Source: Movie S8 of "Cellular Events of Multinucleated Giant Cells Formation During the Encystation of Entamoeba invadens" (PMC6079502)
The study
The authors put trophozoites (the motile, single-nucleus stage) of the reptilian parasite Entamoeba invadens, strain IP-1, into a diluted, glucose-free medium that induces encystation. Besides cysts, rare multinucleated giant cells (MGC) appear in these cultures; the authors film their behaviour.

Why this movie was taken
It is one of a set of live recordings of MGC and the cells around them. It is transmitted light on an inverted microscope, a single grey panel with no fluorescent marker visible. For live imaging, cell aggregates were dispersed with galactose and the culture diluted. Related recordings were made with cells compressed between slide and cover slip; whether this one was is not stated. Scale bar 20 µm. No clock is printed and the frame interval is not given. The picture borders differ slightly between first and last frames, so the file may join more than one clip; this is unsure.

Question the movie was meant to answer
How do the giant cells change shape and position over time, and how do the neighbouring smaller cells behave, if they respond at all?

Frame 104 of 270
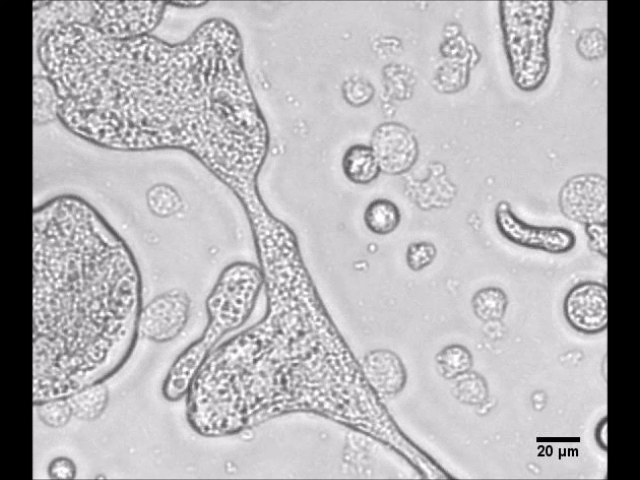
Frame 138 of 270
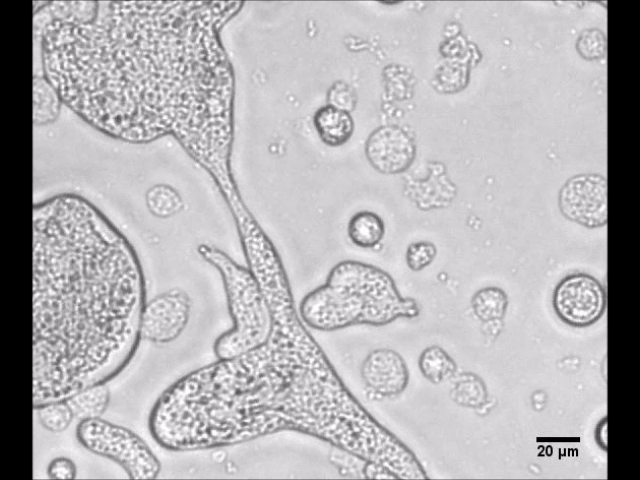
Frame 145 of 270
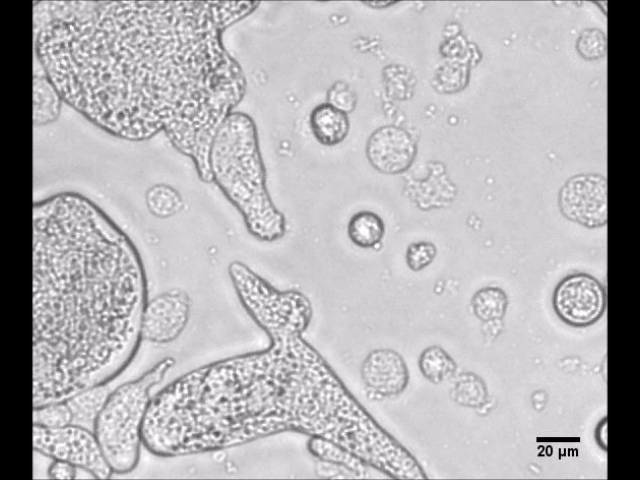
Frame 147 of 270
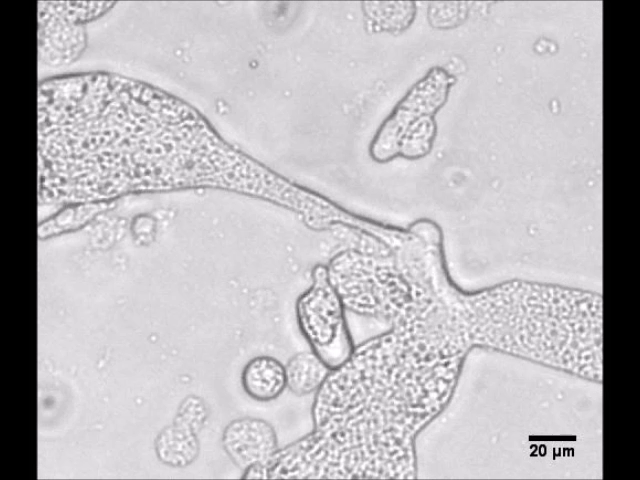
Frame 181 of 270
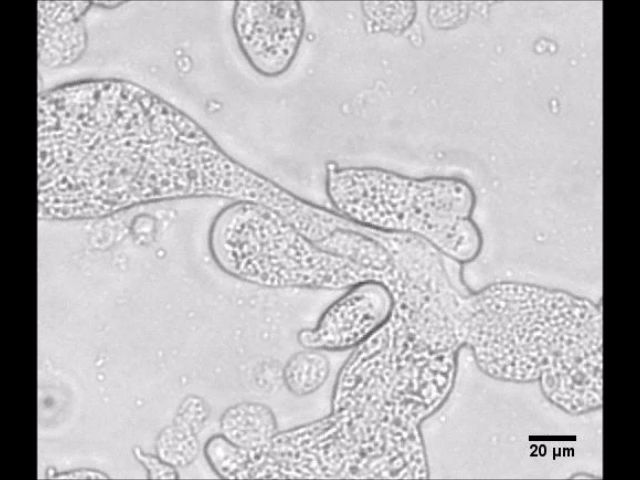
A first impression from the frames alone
A dark-rimmed round cell turns into a pale ghost and is lost from view within about 20 frames. At 147 this round cell has a thick dark rim. At 154 a thin pale outline remains at the same place, at 161 it is fainter, and by 169 only its pale neighbour is clear. The notes treat dark-rimmed and pale round cells as separate passive classes, but this looks like a direct transition between them. Loss of refractility in place fits sudden lysis or loss of osmotic integrity in a rounded cell, as might befall a pre-cyst without a protective wall. If so, the many pale granular bodies may be failed encysters. Swelling, detachment or a local focus shift are alternatives, though neighbouring cells do not show the same change.

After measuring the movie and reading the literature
One round cell abruptly fades to a ghost
In one clip a single dark-rimmed round cell loses about half of its rim contrast between two consecutive camera images, while staying in place and keeping its size, and then fades almost to nothing, as would be expected if it burst or became leaky, although no dye test was made.

No viability dye, wall dye or focus series exists for this movie, so the cause of what follows is untested.

Round, immobile, dark-rimmed cells are scattered among the giant cells in these Entamoeba invadens encystation cultures; the paper labels such cells as cysts. One of them, the only clear one followed in the second clip of Movie S8, seemed to the first reader to turn pale and vanish.

That observation holds for this 1 cell. A crisp dark ring at frame 152 is a thin pale ring of the same size and place at 153. Most file frames are duplicates, so this is one image step. Rim contrast was -83 in all three unique images beforehand, then -42, -19, -13, -10 and finally -6 to -8; interior texture fell from 25 to about 10. Radius changed by about 5% at most and the centre by about 2 px. The touching pale cell and two other pale patches kept correlations of 0.95-0.98 over the step, against 0.58 for this cell. A faint remnant remained for dozens of frames.

One measurement goes the other way: the touching cell's fitted rim also fell by about 10 units at that step. Its fit takes in adjoining edges, so I read this as contamination, but did not test it. The debris patch was too noisy to serve as a focus control.

The best explanation, by inference, is membrane failure with loss of refractile contents. Movement of this one cell along the optical axis is less likely but not strictly excluded. The trigger is unknown: the nearby amoeba did not visibly touch it, and the mounting is not stated.

The wider suggestion, that the many pale granular bodies are failed encysters, is not supported. The fading cell matched its neighbour for only one unique image and then became fainter than the two pale bodies measured; other pale bodies were not measured. Its own stage is unknown.

It did not repeat. The tracker that finds this event finds none in 12 tracks of clip 1, or in 32, 36, 150 and 61 tracks of Movies S4, S5, S6 and S7, the last two scanned in part; tracks are fragments, not cells. S9 was seen only by eye.

The paper text read, Figures 1, 2 and 5 and the supplement do not report it; Fig 5B shows this clip after the cell is gone. Dead encysting cells are known from stained snapshots (PMC8552601). What is left as new is one unstained live example, of low interest.

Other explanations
(1) Focus change of this one cell, by sinking or lifting: about 8%. For: bright-field rims depend on focus; no focus series; the neighbour's fitted rim also fell by about 10 units. Against: rim width and radius constant, touching neighbour's image r=0.97, loss goes on over further steps. A focus shift of the whole field is not supported. (2) Drift, detachment or replacement by another object: about 2%; centre shift about 2 px, outline continuous. (3) Engulfment: about 1%; no cell overlies it at 151-175. (4) Splice, codec or display artefact: about 2%; the cut is at 146/147, duplicates are whole-frame, neighbours steady. (5) Excystation or an emptied wall: about 2%; no emerging cell seen. Within lysis, the trigger (amoeba contact, compression, osmotic stress) is untested. The knob-tailed amoeba is near, but a pale cell lies between them and no contact is visible.

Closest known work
Nearest opened: PMC8552601 (passages): E. invadens encystation; abnormal pot-like walls associated with live cells, with dead cells or free of cells, frequent with a chitinase inhibitor and rare in control culture. Same: some encysting cells die. Differs: stained snapshots. Left as new: only an unstained live view of one rounded cell fading in place. PMC6079502 (source, opened): lysis of very large giant cells, as a still. PMC6066566 (passages): PI counts dying or dead trophozoites by flow cytometry. PMC9429911 (passages): encysting cells become less permeable as they round up; no lysis in the passages read. PMC10818507 (passages): wall intermediates, dead cells stain non-specifically with CFW. Not opened, abstract only: PMC4306356 (cell death versus encystment in protists); PMC10865782 (abrupt lysis leaving a less refractile ghost in bacteria).

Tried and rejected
Drift, splice, brightness and whole-field focus: not supported as causes; single-cell focus change not strictly excluded. Whole-circle fit after frame 158 locks onto granules (r 14.5 px), so the free-side fixed-centre fit was used. The neighbour's rim fit is contaminated by adjoining edges; its fall of about 10 units at the event step is reported, not explained by a separate test. First detector gave many false rings inside giant cells; one run gave no output. Search for repeats in S4-S7: none. Pale-body pathway: not supported by 1 cell against 2 pale bodies. Contact trigger: n=1, not testable. Time in seconds: not recoverable, no clock in S8.

